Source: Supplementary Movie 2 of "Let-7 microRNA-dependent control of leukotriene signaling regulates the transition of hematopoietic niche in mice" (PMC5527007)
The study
The authors delete Drosha, an enzyme needed to make microRNAs, in the vascular endothelium of mouse embryos (Drosha fl/fl; Cdh5-Cre+, called cKO). Cdh5-Cre acts in endothelial cells from about embryonic day 8. They compare these embryos with control littermates and ask what endothelial microRNAs do in the development of blood-forming cells.

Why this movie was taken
It is part of the general check of the heart and circulation in the mutants. It films one cKO embryo at embryonic day 11.5 (E11.5); a separate movie films a control embryo. It is a single view in what looks like ordinary colour light microscopy. No fluorescent marker is described, so colours should be read as natural tissue and blood colour. The frames carry no labels, clock or scale bar. The frame interval, playback speed and magnification are not given, and the paper does not point out individual structures in this view. About half of the file's frames are duplicates.

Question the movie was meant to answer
Is there heart activity in this E11.5 mutant embryo, and if so, what are its rate and regularity?

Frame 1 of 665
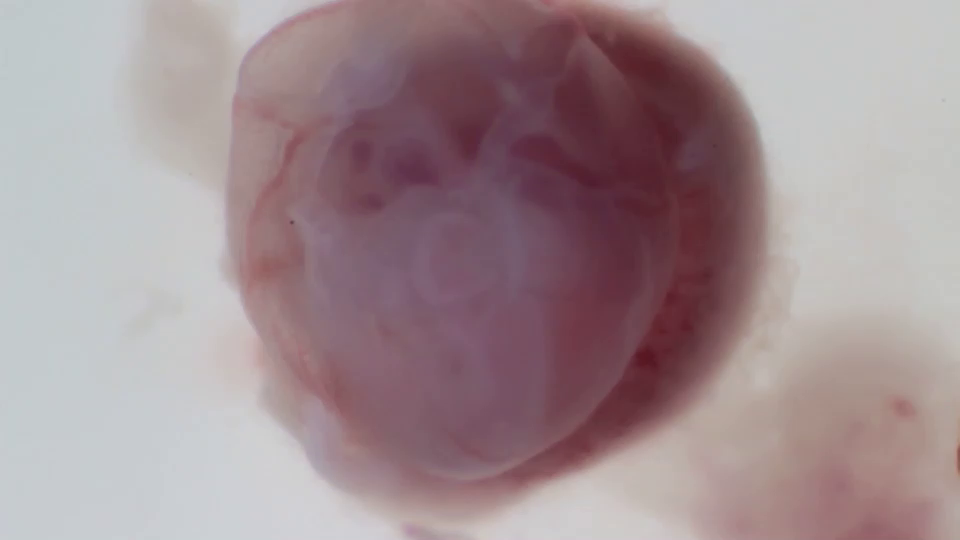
This is a mouse embryo at E11.5, apparently still within or against its extraembryonic membranes: a thin sheet carrying branching, blood-filled vessels, probably yolk sac, wraps one side, and a thicker, blood-rich tissue, perhaps placenta or folded yolk sac, borders the other. The embryo lies roughly side-on and curled, with a large pale head that carries a ring, probably the eye, and a pale paddle, probably a limb bud, near its other end. At this age, pacemaker cells at the heart's inflow normally trigger a wave of contraction through atria and then ventricles, driving mostly nucleated, yolk-sac-derived red cells through the embryo, yolk sac and placenta. Endothelium lines this whole circuit, including the heart as endocardium, and some arterial endothelial cells give rise to blood stem and progenitor cells, a step that flow is known to support.

Cdh5-Cre removes Drosha from endothelium but should largely spare cardiomyocytes. The movie therefore asks whether the heart still beats, how fast and how regularly, since a failing circulation could disturb blood formation indirectly.

Haemoglobin gives the natural contrast. Three smaller blood pockets sit between the head and a deep red mass that is probably the liver, which is where the heart should lie: a large inner one beside the probable liver, and an upper and a lower one on the outer side, the lower nearer the head. The deep red, elongated bands toward the back are more likely large veins or blood lying behind the embryo. One still frame cannot show beating or flow.

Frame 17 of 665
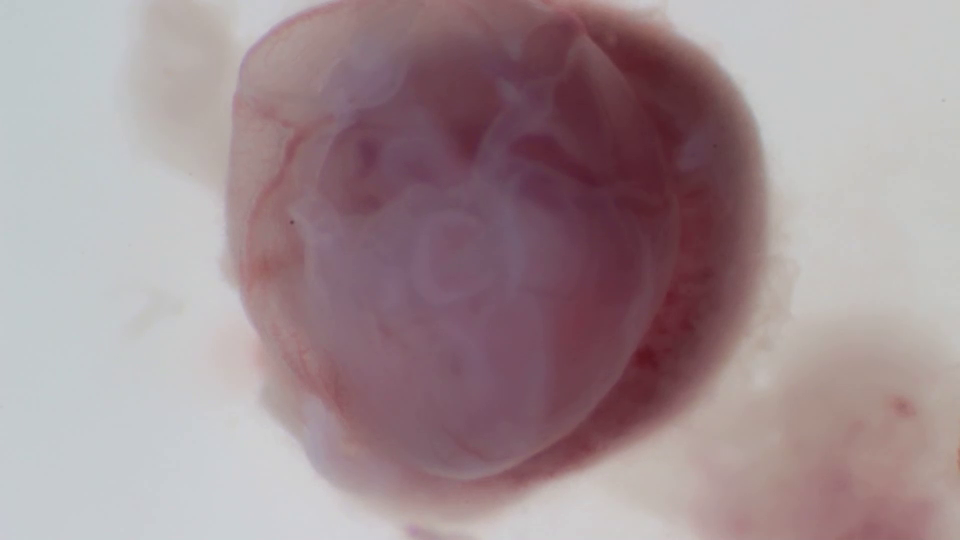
The heart is contracting in this mutant: the inner chamber, a blood-filled compartment beside the probable liver, empties abruptly, while the neighbouring membrane vessels and body outline stay nearly still, so this is local wall movement rather than drift. The chamber is dark with haemoglobin at first, loses most of its blood within about six frames, and stays pale to the end of the interval.

The outer lower pocket does the opposite first: it darkens and enlarges by about half just as the inner chamber empties, then starts to fade. Blood is therefore probably ejected from the inner chamber into it, which would suit a ventricle discharging into an outflow tract or into the other ventricle. In the chick embryo the outflow tract likewise expands as the ventricle ejects and contracts afterwards (PMC3402486).

The outer upper pocket starts small, then lengthens and shifts toward the emptied chamber. It is gaining rather than losing blood, as a relaxing atrium would while the ventricle contracts.

The larger deep red spaces show no comparable change, so they are more likely liver, veins or pooled blood than beating chambers. No refilling of the inner chamber is visible yet, so rate and regularity remain open.

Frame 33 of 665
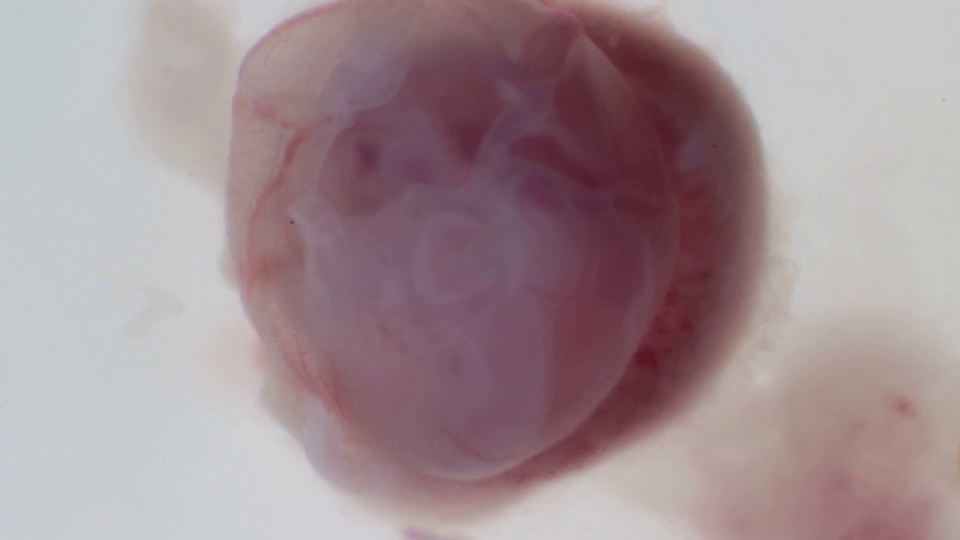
The contraction is finishing downstream while the inner chamber rests empty. The outer lower pocket, which filled as the inner chamber ejected, now drains until only a faint trace is left about ten frames in, and stays pale to the end. This late, slower emptying suits an outflow tract, or a later-activated ventricle, squeezing after the main ventricle.

At the same time the outer upper pocket keeps enlarging and darkening, by about a fifth in area, so blood is collecting there while its walls are relaxed. That is what a probable atrium does while it fills from the veins before the next beat.

The inner chamber stays pale, with only a small patch of blood slowly returning at its centre. It has no second contraction and its main refill has not begun. A chamber that empties in a few frames and then stays empty for many may still be contracted, may have poor inflow, or may simply be slowed by cooling and low oxygen after dissection, so the pause cannot be pinned on lost endothelial microRNAs. The membrane vessels keep their blood and calibre, and no flow can be resolved in them. Rate and regularity need the next beat.

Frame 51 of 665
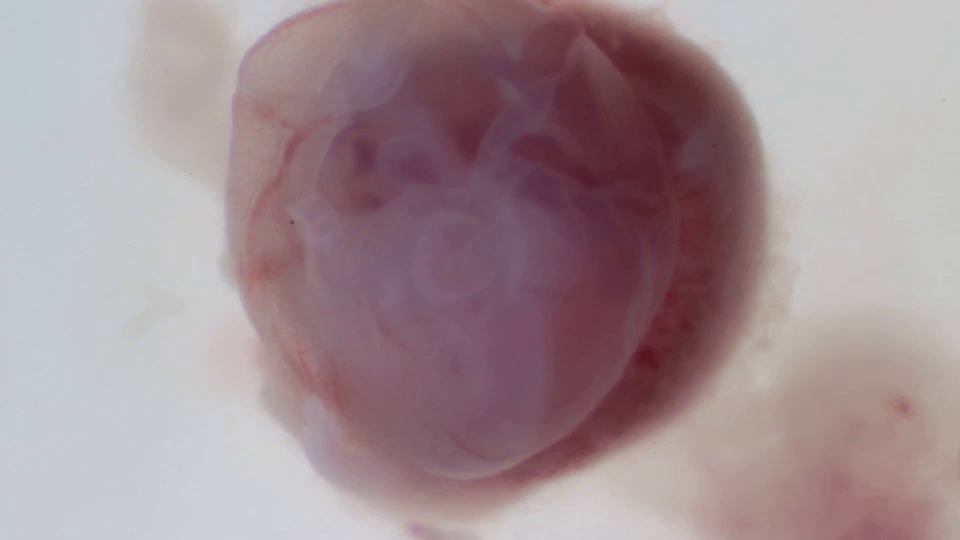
The heart is refilling: blood returns to both chambers that emptied in the first beat, so their walls are letting them expand again. The outer lower pocket starts to darken about six frames in and is nearly refilled by the end. The inner chamber follows some four to six frames later and deepens steadily, reaching roughly half its full darkening. The upper pocket stays dark and large, having already collected most of its blood.

The recovery is gradual, unlike the rapid emptying, and fits passive filling as the probable ventricle relaxes. No neighbouring space visibly empties to supply it: the upper pocket does not shrink, so a contracting atrium is not driving this phase. Blood is more likely passing through the atrium from the veins.

The large blood-filled spaces and membrane vessels hold steady, so the change is confined to the heart region. The cycle of emptying and refilling is well advanced, but no second contraction has appeared. The rate therefore cannot be given even in frames, and regularity will need several beats.

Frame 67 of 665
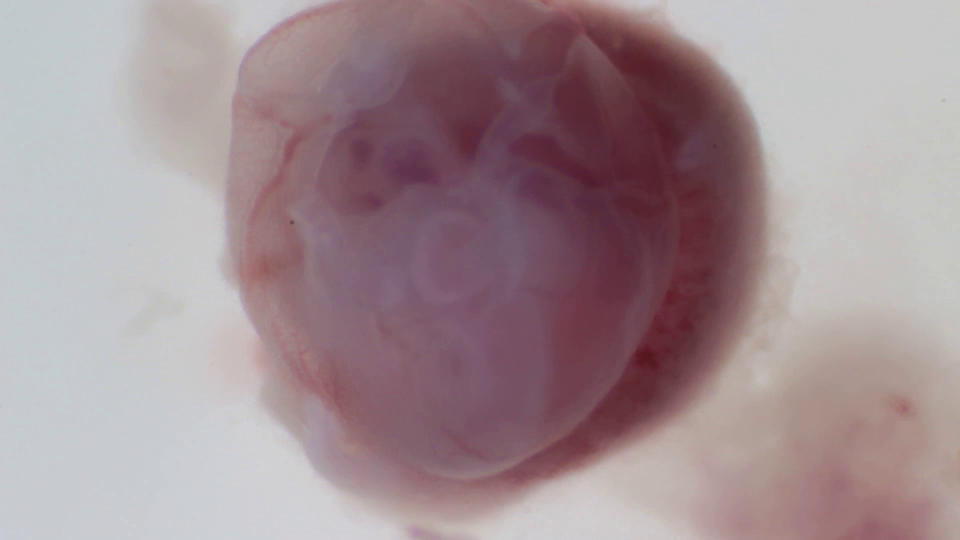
The heart moves from slow filling into the start of its second beat, beginning with the upstream chamber. The inner chamber gains blood steadily through most of the interval, then deepens sharply over the last four frames to about the fullness it had before its first emptying. In those same frames the outer upper pocket first broadens, then shrinks to a small, rounder patch with about 60% of its peak area. The lower pocket stays filled and does not change. Opposite changes in neighbouring spaces are unlikely to come from a change in lighting.

The simplest reading is that cardiomyocytes around the upper pocket have contracted, pushing blood into the relaxed chamber beside it, as an atrium tops up a ventricle. The brief broadening just before could be blood arriving from a contracting region upstream, such as the venous inflow, or the first bulge of the contraction itself. Passive filling has already supplied most of the ventricle's blood, with the final step adding roughly a quarter.

The inner chamber has not yet emptied again, so no ejection-to-ejection interval can be measured. The large blood-filled spaces and membrane vessels show no matching change.

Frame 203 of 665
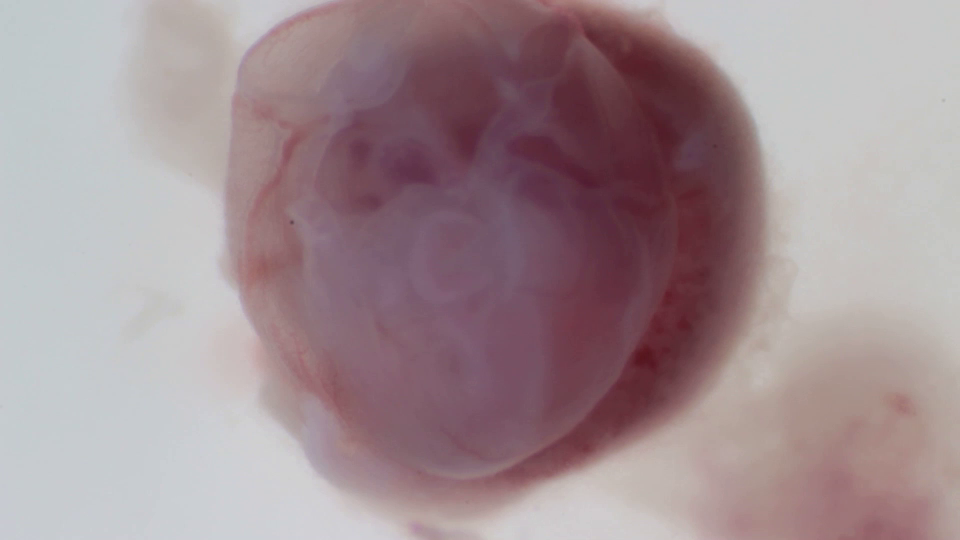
The heart is beating repeatedly and evenly, and each cycle has the same sequence as the first. It ejects twice in this interval, each time about 66 file frames after the ejection before, which suggests steady pacemaker firing and conduction. The inner chamber loses most of its blood within about six frames. The outer lower pocket swells and darkens as this happens, then drains over the next twenty or so, so it again looks like a downstream outflow tract or second ventricle.

The inner chamber then stays pale for about 34 frames, half of the cycle, before refilling over roughly the last 25. Late in each cycle the upper pocket, which has enlarged throughout, shrinks to a small patch as the inner chamber deepens to fullness. Ejection follows that shrinkage by about eight or nine frames. A fixed lag of this kind fits an atrium contracting first and its excitation reaching the ventricle after a conduction delay.

The interval ends with the inner chamber full for the third time since frame 67, just before another ejection. The blood lost per beat is nearly the same in both beats, with no clear sign of failing contraction. Without a time scale, I cannot say whether the rate is slow.

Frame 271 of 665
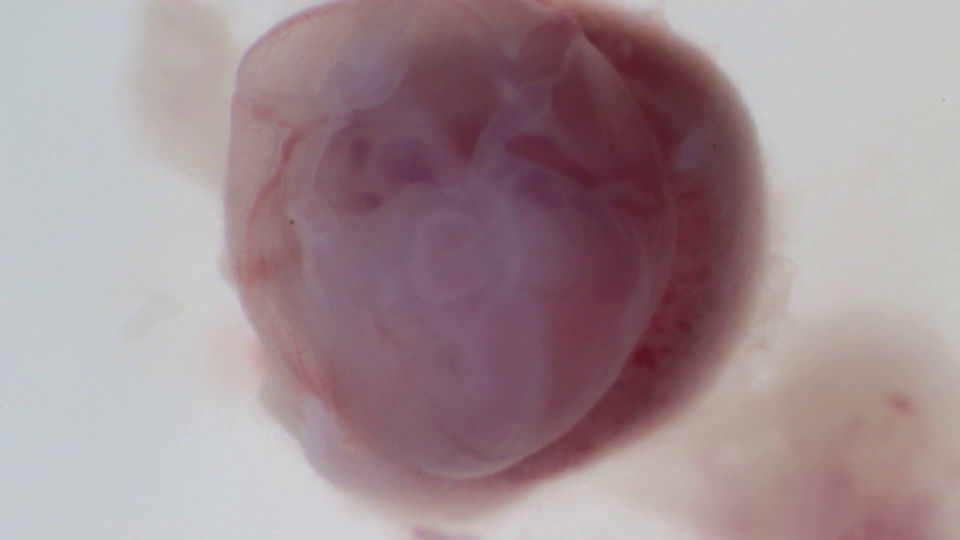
The heart completes another beat in the same order and at nearly the same pace, so pacemaker firing and conduction look stable in this mutant. The inner chamber ejects at once and is largely empty within about ten frames. The outer lower pocket darkens briefly as it receives that blood and then fades, while the upper pocket lengthens and darkens. The lower pocket refills before the inner chamber, which stays pale until about two-thirds of the way through. Near the end the upper pocket shrinks as the inner chamber fills completely, the same late exchange that points to an atrium topping up a ventricle. By the last frame the next ejection is just starting.

The two ejections are about 64 file frames apart, against roughly 66 before. The difference is too small to call quickening. Brisk emptying is followed by about 34 frames with the chamber empty and then about 25 of filling, so filling takes less than half of the beat.

The inner chamber fills slightly less darkly at the end than at the start, too small a change to call weakening. The membrane vessels show no blood loss or calibre change. Beats per minute still require the true frame interval, and one mutant embryo cannot show equivalence to control.

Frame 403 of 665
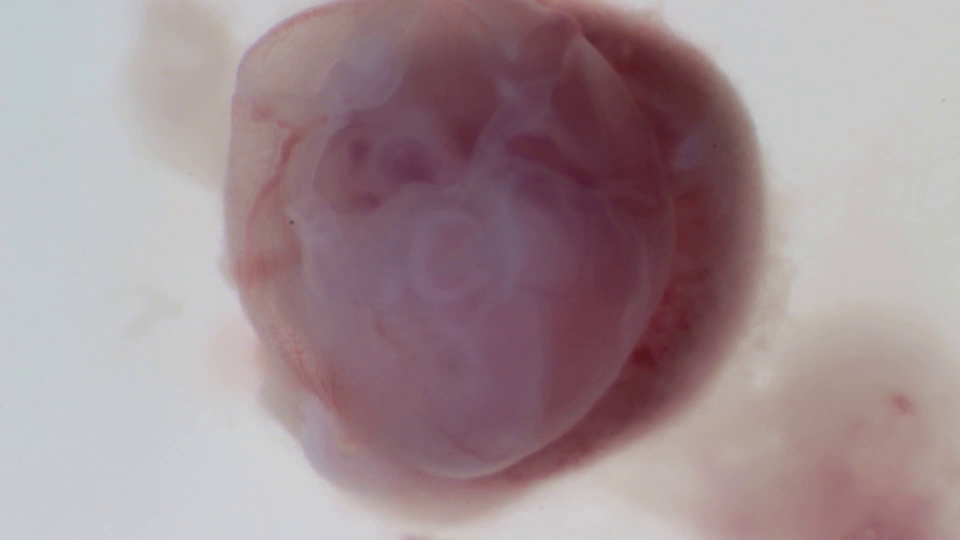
The heart is still beating in the same pattern. It ejects twice in this interval, about 68 file frames apart, so pacemaker firing and conduction remain stable. By the end the inner chamber is again full beside a small upper pocket, at the same point just before ejection.

In each beat the inner chamber largely empties within eight frames, and the outer lower pocket swells as it does so, then drains. The inner chamber holds only a trace of blood for about 35 frames, half of the cycle, then refills steadily over roughly the last 25. The outer lower pocket returns ahead of it. The upper pocket enlarges until it shrinks over the last few frames, and only then does the inner chamber make its final jump, which supplies roughly a quarter of the filling. The probable ventricle is therefore filled mainly by relaxation and venous inflow, with a smaller probable atrial top-up.

The pockets fill a little less darkly than in the first beats, and the blood lost per beat is slightly smaller. The deep vessels have paled slightly too, so part of this may be slow drift rather than weaker pumping. The membrane vessels keep their blood and calibre.

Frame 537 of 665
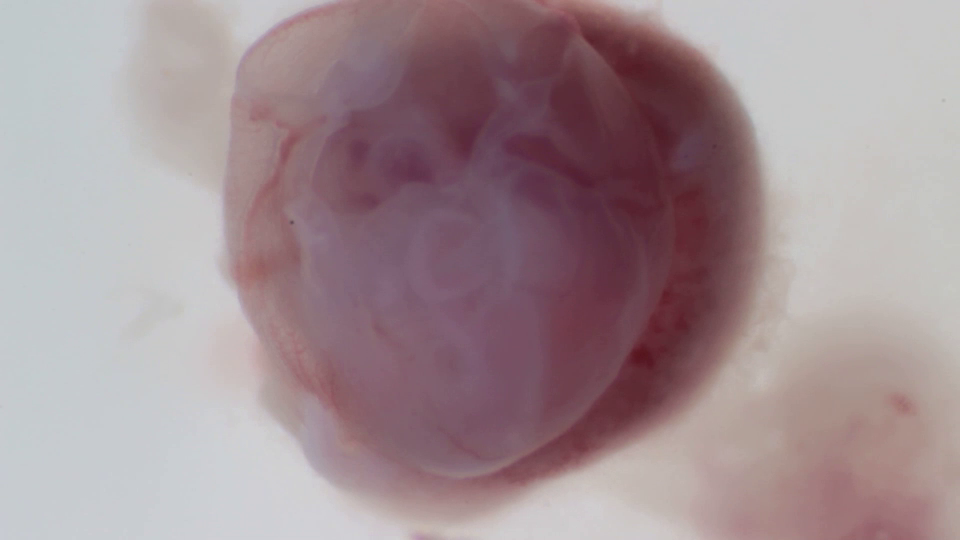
The heart keeps its pace and order of contraction: the two ejections in this interval are about 67 file frames apart, and no beat is skipped or added. Pacemaker firing and conduction are therefore regular so far as this rhythm shows.

In each beat the inner chamber loses most of its blood within eight frames. The outer lower pocket is darkest at that moment, then fades over the next twenty frames, as expected of a region receiving the ejected blood and then squeezing. After a long pause with only a faint trace of blood, the lower pocket returns and the inner chamber refills over roughly the last 25 frames. The upper pocket enlarges until it shrinks at the very end, which supports relaxation and venous inflow doing most of the filling, with a probable atrial top-up.

Peak filling of the inner chamber and the size of all three pockets have become slightly smaller across this interval. Emptying is as brisk and complete as before, so any loss is in how much blood fills the chambers. Reduced venous return after dissection could do this, but the deep vessels also pale a little, so drift may contribute. The membrane vessels are unchanged.

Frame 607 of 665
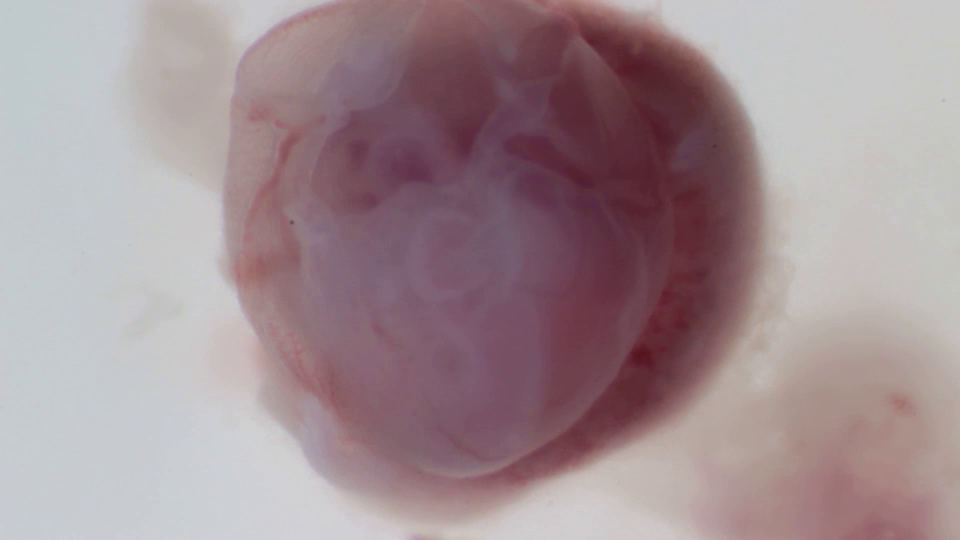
The heart completes one more beat in the same order, and the chambers return to about the same fullness as at the start of the interval, so rhythm and pumping are maintained in this mutant. The inner chamber has emptied to a pale trace within ten frames, while the outer lower pocket darkens briefly and then fades, and the upper pocket lengthens. Blood is clearly returning to both the lower pocket and the inner chamber by about two-thirds of the way through. The upper pocket broadens, then shrinks just before the end as the inner chamber reaches fullness. This again fits ventricular relaxation and venous inflow doing most of the filling, with a probable atrial top-up.

Full state to full state takes about 68 file frames here, close to the average of roughly 67 across all eight beats since frame 67. Ejection intervals over that span have varied only between about 64 and 68 frames, so this beat gives no sign of slowing.

The membrane vessels stay blood-filled. Loss of endothelial Drosha has not visibly stopped the pump by E11.5, but this view does not resolve blood flow and cannot by itself show equivalence to control.

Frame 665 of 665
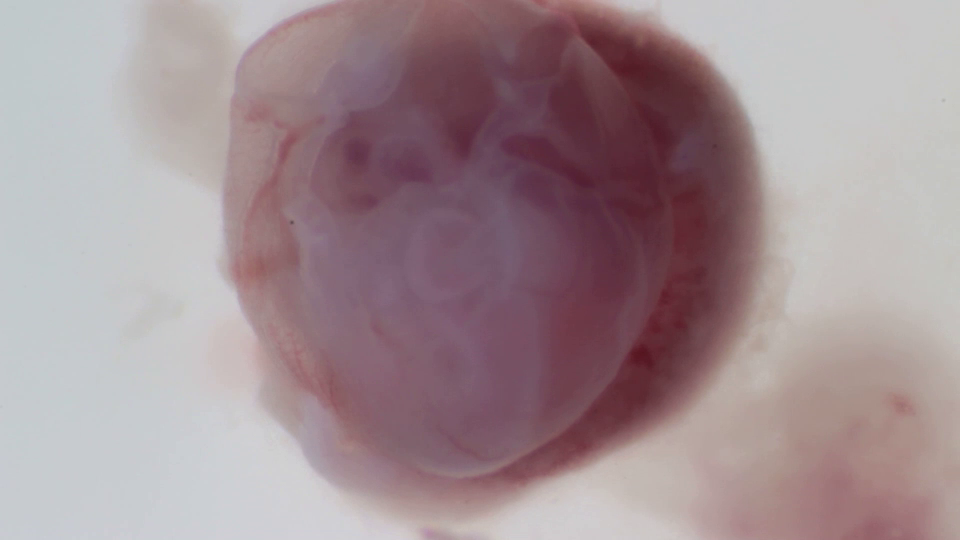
The heart is late in the filling phase of another beat as the movie ends, with the same order of events as before. The inner chamber empties within a few frames, and the outer lower pocket darkens as it does so, then fades by about twenty frames in. The lower pocket begins to return a little over thirty frames in, and the inner chamber refills over the last twenty. In the final frame the outer upper pocket broadens abruptly, as it did just before shrinking in earlier beats, while the inner chamber is only about two-thirds of the way back to full. The movie therefore stops at the onset of the probable atrial contraction, with most of the ventricle's filling already done by relaxation and venous inflow.

This ejection follows the one before by about 69 file frames. Across all ten ejections the intervals run from 64 to 69 frames and average 67, with no skipped beat and no steady trend.

This mutant's heart therefore beats rhythmically to the end, which argues against outright pump failure at E11.5. The blood lost per beat is about a fifth smaller than in the first beat, although slow drift may explain part of that. The rate is 60 times the true file frames per second, divided by 67. Dissection conditions could also alter it, so a control comparison is essential.

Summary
Haemoglobin in the red cells gives the contrast, so each heart chamber pales as blood leaves it and darkens as it refills. The heart of this Drosha-mutant embryo, lying between the head and the probable liver, beats throughout the movie, with ten ejections.

Each beat has the same order. The outer upper pocket, probably an atrium, shrinks as the inner chamber, probably a ventricle, reaches fullness. Some seven or eight file frames later the inner chamber ejects within a few frames. The outer lower pocket swells as it does so, then drains over about twenty frames, so it is probably the outflow tract or the other ventricle. The inner chamber stays pale for about half the cycle, then refills mainly by relaxation and venous inflow, and the last quarter or so arrives with the atrial squeeze. The movie ends at the onset of the next probable atrial contraction.

The membrane vessels stay filled. The blood lost per beat falls by about a fifth from first to last, part of which may be slow drift, since deep vessels also pale slightly. Flow through vessels was not resolved in this view.

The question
Yes, there is heart activity, and it is regular. Ejections fall at about frames 8, 74, 141, 209, 273, 341, 408, 475, 541 and 610. The nine intervals run from 64 to 69 file frames and average 67, with a spread of about 2%. No beat is missed or added and there is no steady trend.

Beats per minute cannot be given, because the true frame interval is unknown: the rate is 60 × true file frames per second ÷ 67. If the file played in real time at 30 frames per second, that would be about 27 per minute, far below the 200–250 quoted for mouse embryos in general (PMC5709407), as might be expected of a dissected, cooled embryo.

The control movie shows the same order of probable atrial then ventricular contraction, at about 79–99 file frames per beat (average 88). If both films were recorded at the same rate, the mutant's heart is not slower than this control. One embryo of each kind, at unknown temperature, cannot show equivalence.

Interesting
First, the upper pocket broadens briefly and then shrinks just as the inner chamber completes filling, and ejection follows at a nearly fixed lag. This is probably atrial contraction with an atrioventricular delay. I am fairly sure of the coupling, less so of the chamber names. High-speed imaging with calcium reporters, or Doppler ultrasound, would test it.

Second, the lower pocket fills while the inner chamber empties and drains afterwards. A chick outflow tract behaves this way, expanding during ejection and then contracting (PMC3402486), but a later-activated second ventricle would look similar. The order is secure, the identity is not. Optical mapping and optical coherence tomography would separate these.

Third, the mutant's inner chamber stays empty for about 34 of 67 frames, against about 26 of 88 in the control's matching chamber. This could mean prolonged contraction, poor relaxation or low venous return, and might reflect endocardium lacking microRNAs, since Cdh5-Cre should also act there. Temperature, time since dissection, viewing angle and embryo-to-embryo variation are equally possible. Ejection and filling measurements in several mutants and littermates at controlled temperature, with Drosha and mature microRNAs measured in sorted endocardium, would test it.

